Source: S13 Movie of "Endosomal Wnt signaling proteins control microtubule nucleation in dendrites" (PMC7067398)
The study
The authors image neurons in living, whole-mounted Drosophila third-instar larvae to ask how sites of microtubule nucleation are positioned in dendrites, and test whether Wnt signalling proteins and membrane organelles play a part.

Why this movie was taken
It is one of two example movies of a class I dendritic arborization neuron expressing three tagged proteins, with no injury or knockdown described. EB1-GFP (green) marks the growing plus ends of microtubules, seen as moving comets. dsh-GFP (also green) marks dishevelled, a Wnt signalling scaffold protein. Rab5-RFP (red) marks early endosomes. Because EB1 and dsh share the green channel, the authors tell them apart by behaviour. Single merged view of a dendrite branch point, filmed on a confocal microscope at one frame per second; the printed clock runs from 0 to 119 s. Red arrows added by the authors mark puncta of interest and white arrows follow growing plus ends. Scale not stated.

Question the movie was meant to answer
Where do growing microtubule ends first appear in this part of the dendrite, relative to the dsh and Rab5 signals?

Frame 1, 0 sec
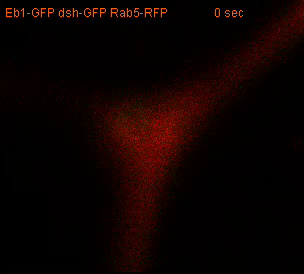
The class I dendritic arborization neuron is maintaining microtubules in its dendrite without a centrosome, so new filaments must be nucleated locally. In other work on Drosophila dendrites, most microtubules point their plus ends toward the cell body, and γ-tubulin, the nucleator, concentrates at branch points. How it is held there is the open question. Candidates are dishevelled, a scaffold that Wnt receptors recruit, and early endosomes, which carry Rab5 and could serve as a platform for both. EB1 binds only the growing tip of a microtubule, so the place where a comet first appears approximates a nucleation site, although a shortening microtubule that resumes growth would look the same. EB1 and dsh share a fluorophore, so a spot that stays put is probably dsh, while one that travels steadily is a plus end.

At 0 s the branch point joins two thick dendrite segments and a much fainter third one. Rab5 signal fills the thick segments diffusely and is strongest in the junction, where the cytoplasm is widest; no discrete endosome stands out. A faint, patchy GFP haze lies in the junction beside the faint branch, which could be dsh, EB1 or both. No comet is recognisable, so the frame shows no growth yet; blur and noise could hide small puncta.

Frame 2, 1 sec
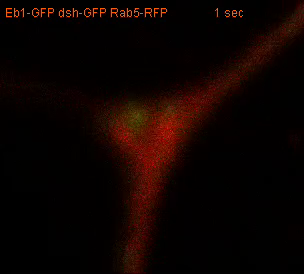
The branch point appears to hold a local pool of GFP-tagged protein, most likely dishevelled gathered in the junction where the faint branch joins. The haze noted at 0 s now resolves into a rounded patch, with a weaker spot at the base of one thick branch. The patch probably did not assemble in this second: the dendrite edges sharpen and Rab5 brightens throughout at the same time, as expected if the neuron came closer to focus.

Rab5 signal overlaps the patch only weakly and is strongest in the cytoplasm beside it, so early endosomes could lie next to the scaffold, though no single endosome is resolved and blurred light could create some of the overlap. The patch is broad for a single EB1 comet, which favours dsh, but clustered plus ends are possible. Whether it stays put will help decide. No plus end can yet be seen leaving it, so nucleation here remains untested.

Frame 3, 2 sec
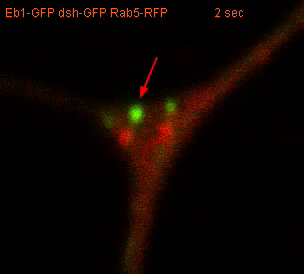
The branch point holds GFP puncta, probably dishevelled, with early endosomes close by. The GFP patch is now a compact, bright punctum in the same place, marked by the authors' arrow, with a dimmer one near the thick branch and a faint one at the base of the faint branch. All three line the junction's edge between those branches. Rab5 resolves into two discrete spots, probably early endosomes or small clusters of them, slightly deeper in the junction and each close to a GFP punctum.

A weaker signal in the Rab5 channel also coincides with the brightest punctum. It could be an endosome that carries the scaffold, but it is only about a fifth as strong as the GFP there, so GFP light leaking into that channel could explain it. Whether Rab5 and dishevelled share this body therefore stays open.

Everything sharpened together, so the neuron came into focus rather than assembling these bodies in a second; the broad patch at 1 s was largely blur. The brightest punctum's unchanged position supports dsh, though one second cannot exclude EB1. No plus end is yet seen emerging.

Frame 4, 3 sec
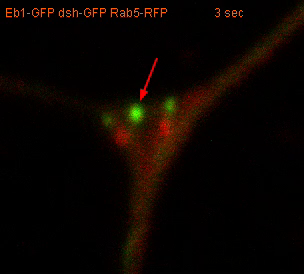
The branch point keeps the same arrangement, with the bright GFP punctum in place beside its two dimmer neighbours and no plus end leaving any of them. That persistence fits an anchored dishevelled scaffold, but only weakly. In other work on Drosophila dendrites, EB1 comets advance roughly a tenth of a micrometre per second, so a plus end would probably move by less than the spot's own width in one frame. The dimmer puncta remain even less certain: the one near the thick branch looks slightly elongated, which could be an EB1 comet beginning to move or just noise.

The two Rab5 spots also persist beside the GFP puncta without merging with them, supporting distinct early endosomes or clusters near the scaffold. The one nearer the faint branch is dimmer and more spread out, perhaps because the endosomes jostle or drift slightly out of focus. The neighbouring GFP punctum does not blur with it, so the two need not be rigidly attached.

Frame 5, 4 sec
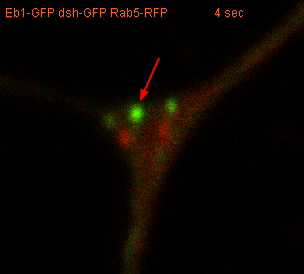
The dendrite already has a growing microtubule, but in the opposite thick dendrite rather than at the puncta. A GFP streak lying along that dendrite since 2 s has moved toward the branch point by 4 s, by more than half a punctum's width, while the puncta shift far less. EB1 on a plus end entering the junction from farther out would look like this. Its start lies nearer or beyond the edge of view and cannot be placed.

The bright GFP punctum holds its place and nothing emerges from it, which adds slightly to the case for anchored dishevelled. The dimmer punctum near the thick branch is round again, so the elongation at 3 s was probably noise. Both dimmer puncta, and the Rab5 spot beside the faint branch, shift slightly the same way, suggesting a small movement of the tissue.

That Rab5 spot is compact again while the other has become more diffuse, probably because the endosomes jostle or pass through focus. They remain next to the GFP puncta.

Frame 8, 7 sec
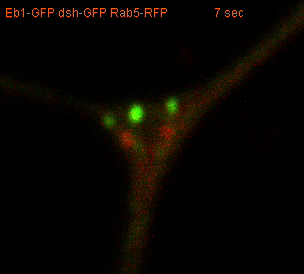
The plus end in the opposite thick dendrite keeps growing toward the branch point until about 6 s, then its EB1 signal weakens at 7 s before reaching the junction. From 2 to 6 s the GFP streak covers between one and two punctum widths, with no Rab5 spot moving alongside, as expected for a polymerising tip that then pauses, shrinks or leaves focus.

Over the same seconds the three GFP puncta hold their places and no plus end clearly leaves them. A tip growing at the pace of this comet would have left its starting position, so the case that they are anchored dishevelled is stronger, although a paused plus end is not ruled out. The brightest punctum's slight gain in intensity is probably focus.

The Rab5 spot nearer the thick branch is compact again and slightly nearer that branch, while its partner moved only a little, deeper into the junction. The early endosomes probably jostle near the scaffold without being rigidly fixed to it. From 6 s, a faint GFP streak lies just beyond the Rab5 spot near the faint branch, too weak to call a comet.

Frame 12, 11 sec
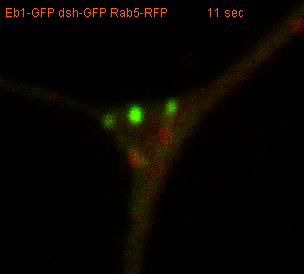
One early endosome is leaving the scaffold, so the close pairing of Rab5 and GFP puncta is not fixed here. The Rab5 spot nearer the faint branch slides along the junction's edge toward the opposite thick dendrite, slowly until 9 s and then faster. Because it keeps one direction, motor transport along a microtubule is more likely than the local jostling I proposed for it at 7 s.

The faint GFP streak moves with it, at its leading side. It could be dsh or another GFP-tagged pool on the endosome, or an EB1 comet running alongside. The shared pace favours a physical link, but the streak is too dim to decide, and no microtubule start can be assigned to it.

All three GFP puncta stay behind, strengthening the case for anchored dishevelled. The other Rab5 spot remains near its punctum but spreads out, and a new Rab5 spot appears far along the thick branch at 11 s, possibly another endosome arriving.

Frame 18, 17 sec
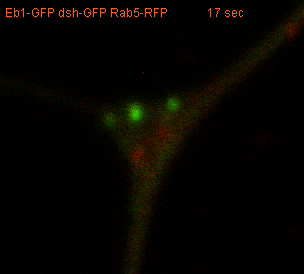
The early endosome that was sliding along the junction's edge has stalled at the mouth of the opposite thick dendrite, so my statement that it was leaving was premature. Its Rab5 spot advances until about 13 s, pauses, and by 17 s lies slightly back toward the junction. Loss of motor grip, opposing motors or tethering could each stop it.

Its GFP streak merges with the Rab5 spot by 12–13 s and then fades, rather than running ahead as a free EB1 comet should. That favours GFP-tagged protein on the endosome, though a comet leaving focus is possible.

Behind it, a second faint GFP spot appears from 12 s, between the endosome and the punctum at the base of the faint branch. This could be a new plus end, but it barely advances and is lost by 17 s.

The three probable dishevelled puncta stay anchored; their shared dimming at 17 s is probably focus. The distant endosome creeps toward the branch point.

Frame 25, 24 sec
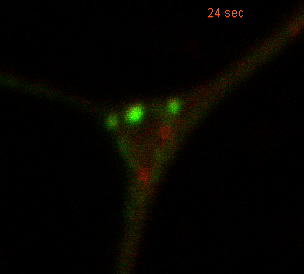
The early endosome stalled at the mouth of the opposite thick dendrite has resumed its run. Its Rab5 spot holds still until 19 s, advances into the dendrite's neck by 22 s, then pauses again. Such bursts fit intermittent motor transport, and the GFP puncta do not follow. The other Rab5 spot stays beneath the punctum near the thick branch, while the distant endosome has stopped creeping inward.

The brightest GFP punctum, round until 20 s, broadens from 22 s and is brighter and oblique at 24 s. A plus end starting on or beside the dishevelled scaffold could cause this, but all three puncta brighten together at 24 s, so focus contributes, and nothing has separated from it.

A faint GFP streak also lies along the junction's edge, between the punctum at the base of the faint branch and the endosome. It is hinted at from 20 s and clearest at 24 s. It could be a growing plus end, but it shows no steady advance, so its start cannot be placed.

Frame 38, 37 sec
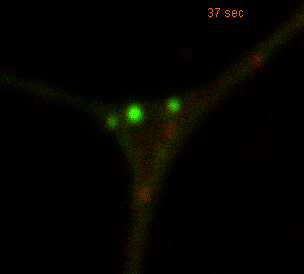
The dendrite is moving early endosomes through the branch point in bursts while its GFP puncta stay anchored. The endosome in the neck of the opposite thick dendrite creeps until 30 s, steps deeper by 33 s, then nearly stalls. The distant endosome in the thick branch lingers until 33 s, then runs inward, covering more than a punctum's width every two seconds by 37 s. Both head the same way through the branch point, as motors on similarly oriented microtubules would carry them, though the motor cannot be identified here. The third Rab5 spot stays beneath its punctum, blurring and re-forming.

The brightest punctum is round at 28–30 s, oblique at 33–35 s and round again at 37 s, with nothing separating. This weakens my 24 s suggestion of a plus end starting there: the shape change is probably noise or focus, though a brief, failed growth is possible. The GFP streak along the junction's edge also flickers in place, fitting diffuse edge signal better than an advancing comet.

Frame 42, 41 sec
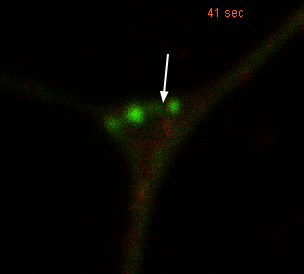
A microtubule plus end has probably begun growing from the brightest GFP punctum, the first event here that looks like local nucleation. The punctum gains a faint shoulder at 39 s, and at 40–41 s a GFP streak stretches from it along the junction's edge, nearly reaching the punctum near the thick branch. The authors' white arrow follows its leading end. The bright body stays behind, as an anchored dishevelled scaffold should while EB1 tracks the tip away from it. Regrowth of an existing microtubule would look the same. So could a tip that came from the faint branch's base, because GFP also rises between that punctum and the brightest one from 38–39 s. The puncta dim meanwhile, so blur may contribute.

Whether an early endosome sits at the start cannot be decided. The weak Rab5-channel signal on the brightest punctum has kept the same proportion to its GFP since 2 s while diffuse Rab5 faded by about half, which fits leaked GFP light. The nearest distinct Rab5 spot lies beneath the punctum being approached. The distant endosome keeps moving inward.

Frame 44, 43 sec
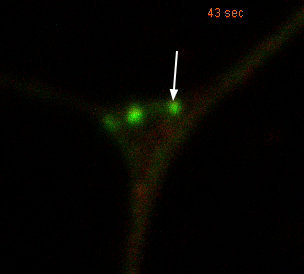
The plus end that probably started at the brightest punctum has now reached the punctum near the thick branch. The GFP streak meets that punctum by 42 s, and at 43 s the authors' arrow rests on it. The punctum is slightly brighter and more compact at 43 s, as expected if EB1 on the tip overlaps dishevelled there, but focus could do the same, and the shared fluorophore hides which protein contributes. The brightest punctum stays put, supporting its role as an anchored origin.

A faint GFP band still links the two puncta rather than clearing behind a compact comet. It may be weak EB1 along the comet's tail, a second plus end or diffuse edge signal, so only a comet emerging beyond the second punctum would confirm continued growth.

The punctum at the faint branch's base is rounder at 42 s and oblique again at 43 s, which weakens my suggestion of a second plus end there. The Rab5 spot beneath the approached punctum is diffuse again, and the distant endosome has paused.

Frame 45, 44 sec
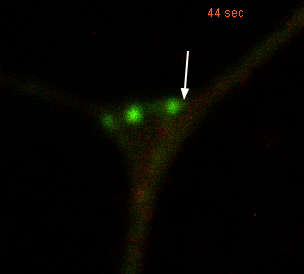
The plus end is probably passing the punctum near the thick branch and heading into the mouth of that branch. A faint GFP shoulder now lies on the punctum's far side, where the authors have moved their arrow, while the punctum itself stays behind. That is what EB1 on a growing tip should do as it clears anchored dishevelled. The shoulder is barely above the diffuse signal and has not separated, so this is not yet the independent comet I asked for at 43 s.

All three GFP puncta shift slightly together away from the thick branch, so the tissue moved a little; the shoulder extends the opposite way, which makes that drift an unlikely cause. The GFP band between the two brighter puncta persists and is brighter toward the second punctum, as expected if it is the tail of EB1 behind this tip, although diffuse edge signal could add to it.

Rab5 is diffuse around the puncta, which leaves an endosome at the origin unproven.

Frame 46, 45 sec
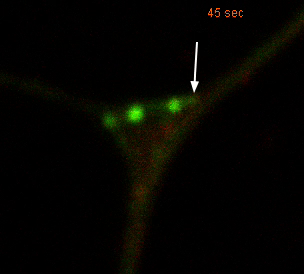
The plus end probably continues to grow past the punctum near the thick branch and is now entering the mouth of that branch. The shoulder seen at 44 s has lengthened into a faint GFP streak with a slightly brighter end, under the authors' arrow, about one punctum's width beyond the body that stays behind. The advance in this second roughly matches the pace at which the streak crossed between the two puncta, as expected if EB1 is tracking one steadily polymerising tip. This strengthens the case for a single microtubule that began at or near the brightest punctum, although the streak is still continuous with the second punctum, so a fresh start there is not excluded.

All three puncta shift slightly toward the thick branch and look crisper, so drift and refocusing contribute, but the tip gains far more ground than they do. Weak Rab5 signal at the tip is probably the branch's diffuse pool. Rab5 gathers slightly again beneath the second punctum, not at the presumed origin.

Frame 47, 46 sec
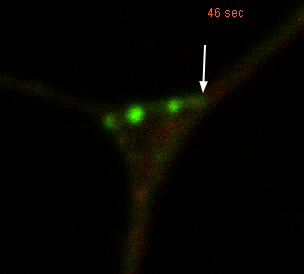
The plus end keeps growing into the mouth of the thick branch. Its GFP streak gains over half a punctum's width in this second while all three puncta stay almost still, so drift explains little of the advance. The leading part is now broader and clearer, as EB1 on a polymerising tip could look, but it still joins the second punctum, so a restart there remains possible.

Behind it, the GFP band fades close to the brightest punctum, as the tail of a comet should once the tip has moved on, though one dimmer frame could be noise.

This tip grows opposite to the two moving endosomes and the same way as the comet seen in the opposite thick dendrite at 2–6 s. If nearby microtubules share this orientation, those endosomes were probably moving toward minus ends, as dynein would carry them; in other work on these dendrites, dynein transports Rab5 endosomes and most microtubules are minus-end-out (PMC11703082). Rab5 is diffuse at the tip.

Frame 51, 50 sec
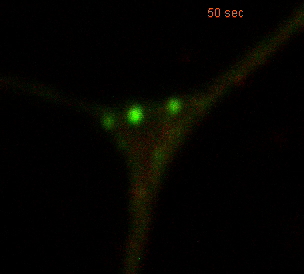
The plus end advances a little farther into the mouth of the thick branch, then its EB1 signal fades. The GFP streak lengthens at 47 s, makes no clear further gain at 48 s, dims at 49 s and is barely above the diffuse signal by 50 s. The microtubule may have paused or begun to shrink, since EB1 leaves a tip that stops growing, but the tip could also have moved out of focus. The authors' arrow is gone after 46 s, and no separate comet emerges, so a start at the second punctum is still not excluded.

The GFP band between the two brighter puncta fades earlier than the streak, as the rear of a comet should, which supports one tip that came from the direction of the brightest punctum. All three puncta stay in place, with the brightest nearly as strong as before, consistent with anchored dishevelled that persists after growth ends. Weak Rab5 signal lingers beneath the second punctum, while none on the brightest can be separated from its GFP.

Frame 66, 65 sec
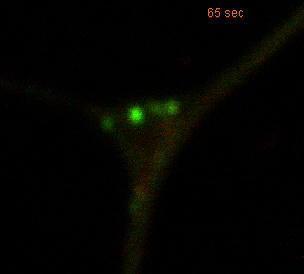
A second episode of microtubule growth may be starting on the junction's edge, after a quiet spell in which the three probable dishevelled puncta held their places with nothing leaving them. GFP first gathers beside the punctum near the thick branch, on its junction side, at 62–63 s, and then spreads toward the brightest punctum until a clear streak lies between them at 65 s. The gap next to the brightest punctum stays dark at the start, so this does not look like the shoulder that left it at 39 s. EB1 on a plus end starting near the second punctum, or on one rising into focus there, fits better; the next positions should show which way it grows.

The distant endosome runs inward from 50 s, reaches the mouth of the thick branch by about 55 s, and then can no longer be told from diffuse Rab5. At 65 s a weak Rab5 spot lies beneath the second punctum, about two punctum widths from the first GFP, so closeness is suggestive only.

In the opposite thick dendrite, a faint GFP patch at 62 s lies slightly farther out at 65 s, beyond the Rab5 signal: possibly a comet, or GFP on an endosome.

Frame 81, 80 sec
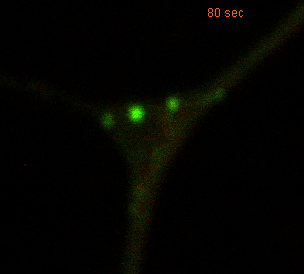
The dendrite has now grown a microtubule into the thick branch, giving the separate EB1 comet that the first episode lacked. The GFP streak overlaps the punctum near that branch at 68 s, emerges beyond it by 69–70 s and forms a detached comet in the branch by about 75 s. It advances roughly half a punctum's width each second until 76 s, then gains little ground to 80 s, so polymerisation has probably slowed.

The tip therefore grows outward, but its start is uncertain. The signal first gathered beside the second punctum and filled back toward the brightest one before anything moved outward, so the origin lies in the gap or near the second punctum rather than clearly at the brightest. A tip rising into focus, or two plus ends, could also give that sequence. The gap clears as the comet leaves. A second growth episode along this edge fits a lasting local source near probable dishevelled, or regrowth of one microtubule.

In the opposite thick dendrite, the GFP patch flickers in place beside Rab5, which favours endosome-associated protein over the comet I suggested at 65 s.

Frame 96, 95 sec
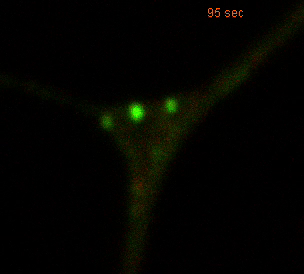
The microtubule that grew into the thick branch is still extending, more slowly than when it left the junction. Its GFP comet keeps its outward direction from 80 to 90 s, gaining between one and two punctum widths, less than half its earlier pace, and gains about another width by 95 s. The comet grows dimmer and longer by 92–95 s while the puncta stay bright, so EB1 may be thinning at the tip before growth ends, although the branch alone slipping out of focus could look the same. Because it still advances, it has not clearly stalled.

The branch point starts no third growth episode that I can see: the edge between the two brighter puncta stays clear, and all three puncta hold their places with only small shifts. Probable dishevelled is thus present continuously while growth is occasional, so the scaffold alone does not appear to set the timing.

Rab5 remains diffuse in the junction, with a weak patch in the opposite dendrite's neck, so an early endosome at either earlier start stays unproven.

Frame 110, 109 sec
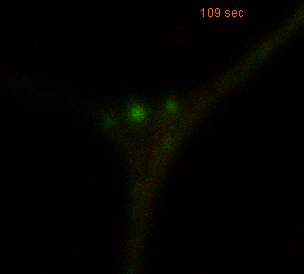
The branch point's probable dishevelled puncta stay anchored, with no plus end seen leaving them, so the quiet spell on that edge continues. All three dim and spread, most strongly the one at the faint branch's base, while that branch nearly disappears. They partly recover by 105–107 s and dim again at 109 s, so the junction is probably tilting out of focus rather than losing scaffold. Weak EB1 comets could now be missed.

The earlier comet in the thick branch makes little further gain after 97 s and cannot be followed from about 101 s. Its microtubule may have stopped growing, but the focus loss prevents a firm conclusion.

On the edge between the two thick dendrites lies a weak GFP patch that has stayed in place since the first seconds. It could be a dimmer dishevelled body or a local excess of GFP-tagged protein. At 109 s new GFP appears about one punctum's width from it, toward the thick branch: possibly a plus end beginning there, which one dim frame cannot establish. Rab5 shows no discrete endosome at that place.

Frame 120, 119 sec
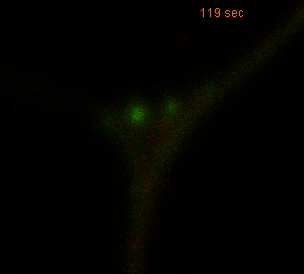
The dendrite probably grows another microtubule into the thick branch, this time along the junction's edge between the two thick dendrites and away from the three puncta. The GFP that appeared at 109 s moves steadily along that edge, passes the punctum near the thick branch by about 114 s and enters the branch by 119 s, covering several punctum widths. The puncta stay in place, so drift cannot explain this, and no Rab5 spot is seen travelling with it, which favours EB1 on a plus end. It is broad and dim, probably from poor focus.

No comet was seen approaching from the opposite thick dendrite, so the tip probably started, or regrew, about one punctum's width from the weak stationary GFP patch on that edge. If that patch is a dim dishevelled body, this start resembles the first; if it is only diffuse protein, growth here can begin without a visible scaffold. The image cannot decide.

All three growth episodes at the junction head into the same branch, and the comet of 2–6 s grew that way too, supporting a shared orientation. Only the first clearly leaves the brightest punctum.

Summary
The dendrite grows microtubules locally at its branch point, near stable puncta that are probably dishevelled. Three GFP puncta come into focus by 2 s and hold their places to 119 s, as an anchored scaffold should, although the shared fluorophore prevents certain identification. A fourth, much weaker patch stays on the edge between the thick dendrites until at least 108 s. Early endosomes, marked by Rab5, are more mobile. Two lie near puncta at 7 s; one moves in bursts into the opposite thick dendrite by about 33 s, and a third runs inward along the thick branch until about 55 s.

A comet already growing in the opposite thick dendrite moves toward the junction at 2–6 s and fades. A plus end probably leaves the brightest punctum at 39–41 s, passes the next punctum by 45 s, and loses its EB1 signal by 50 s. A second streak gathers beside that next punctum from 62 s and becomes a separate comet in the thick branch by 75 s. A third plus end appears near the weak patch at 109 s and enters the same branch by 119 s. Growth is therefore occasional, while the puncta persist.

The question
The movie answers partly. The clearest start is at or beside the brightest, probably dishevelled punctum: it gains a shoulder at 39 s, and a streak extends from it at 40–41 s. GFP also rises on the faint-branch side then, so a passing tip is not fully excluded. The second episode begins between the two brighter puncta, nearer the second, and the third about one punctum's width from the weak patch. Regrowth of an existing microtubule remains possible each time.

Rab5 at the starts is undecided. The GFP puncta all show a weak Rab5-channel signal, but it is about a fifth of their GFP, keeps that proportion as Rab5 fades, and appears at a similar level on moving comets, so leaked GFP light can explain it. The distinct Rab5 spots lie beside puncta. In other work, only a subset of Wnt-protein puncta at these branch points overlaps Rab5, others sit on stationary clathrin, and some overlap neither (PMC11703082).

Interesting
1. Two early endosomes travel opposite to the plus ends (7–37 s and 33–55 s against comets at 2–6 s and 39–119 s). Dynein could be carrying them toward minus ends. If this dendrite is minus-end-out, as is usual in these neurons (PMC3570434), the cell body probably lies along the thick branch. I am moderately sure of the directions, less of the motor. Kymographs of EB1 and Rab5 in separate channels, with dynein reduced, would test this.

2. Two growth episodes follow the same edge about 25 s apart, yet appear at different points on it. Neighbouring sites may fire in turn, or one microtubule may shrink and regrow. Confidence is low. Labelling tubulin and γ-tubulin alongside EB1 would separate these.

3. A faint GFP streak moves with an endosome at 7–13 s, merges with its Rab5 spot and fades. Endosomes might carry dishevelled, but a comet beside one is possible. Confidence is low. Two-colour imaging of dishevelled and Rab5 without EB1, with a GFP-only control for leakage, would test it.

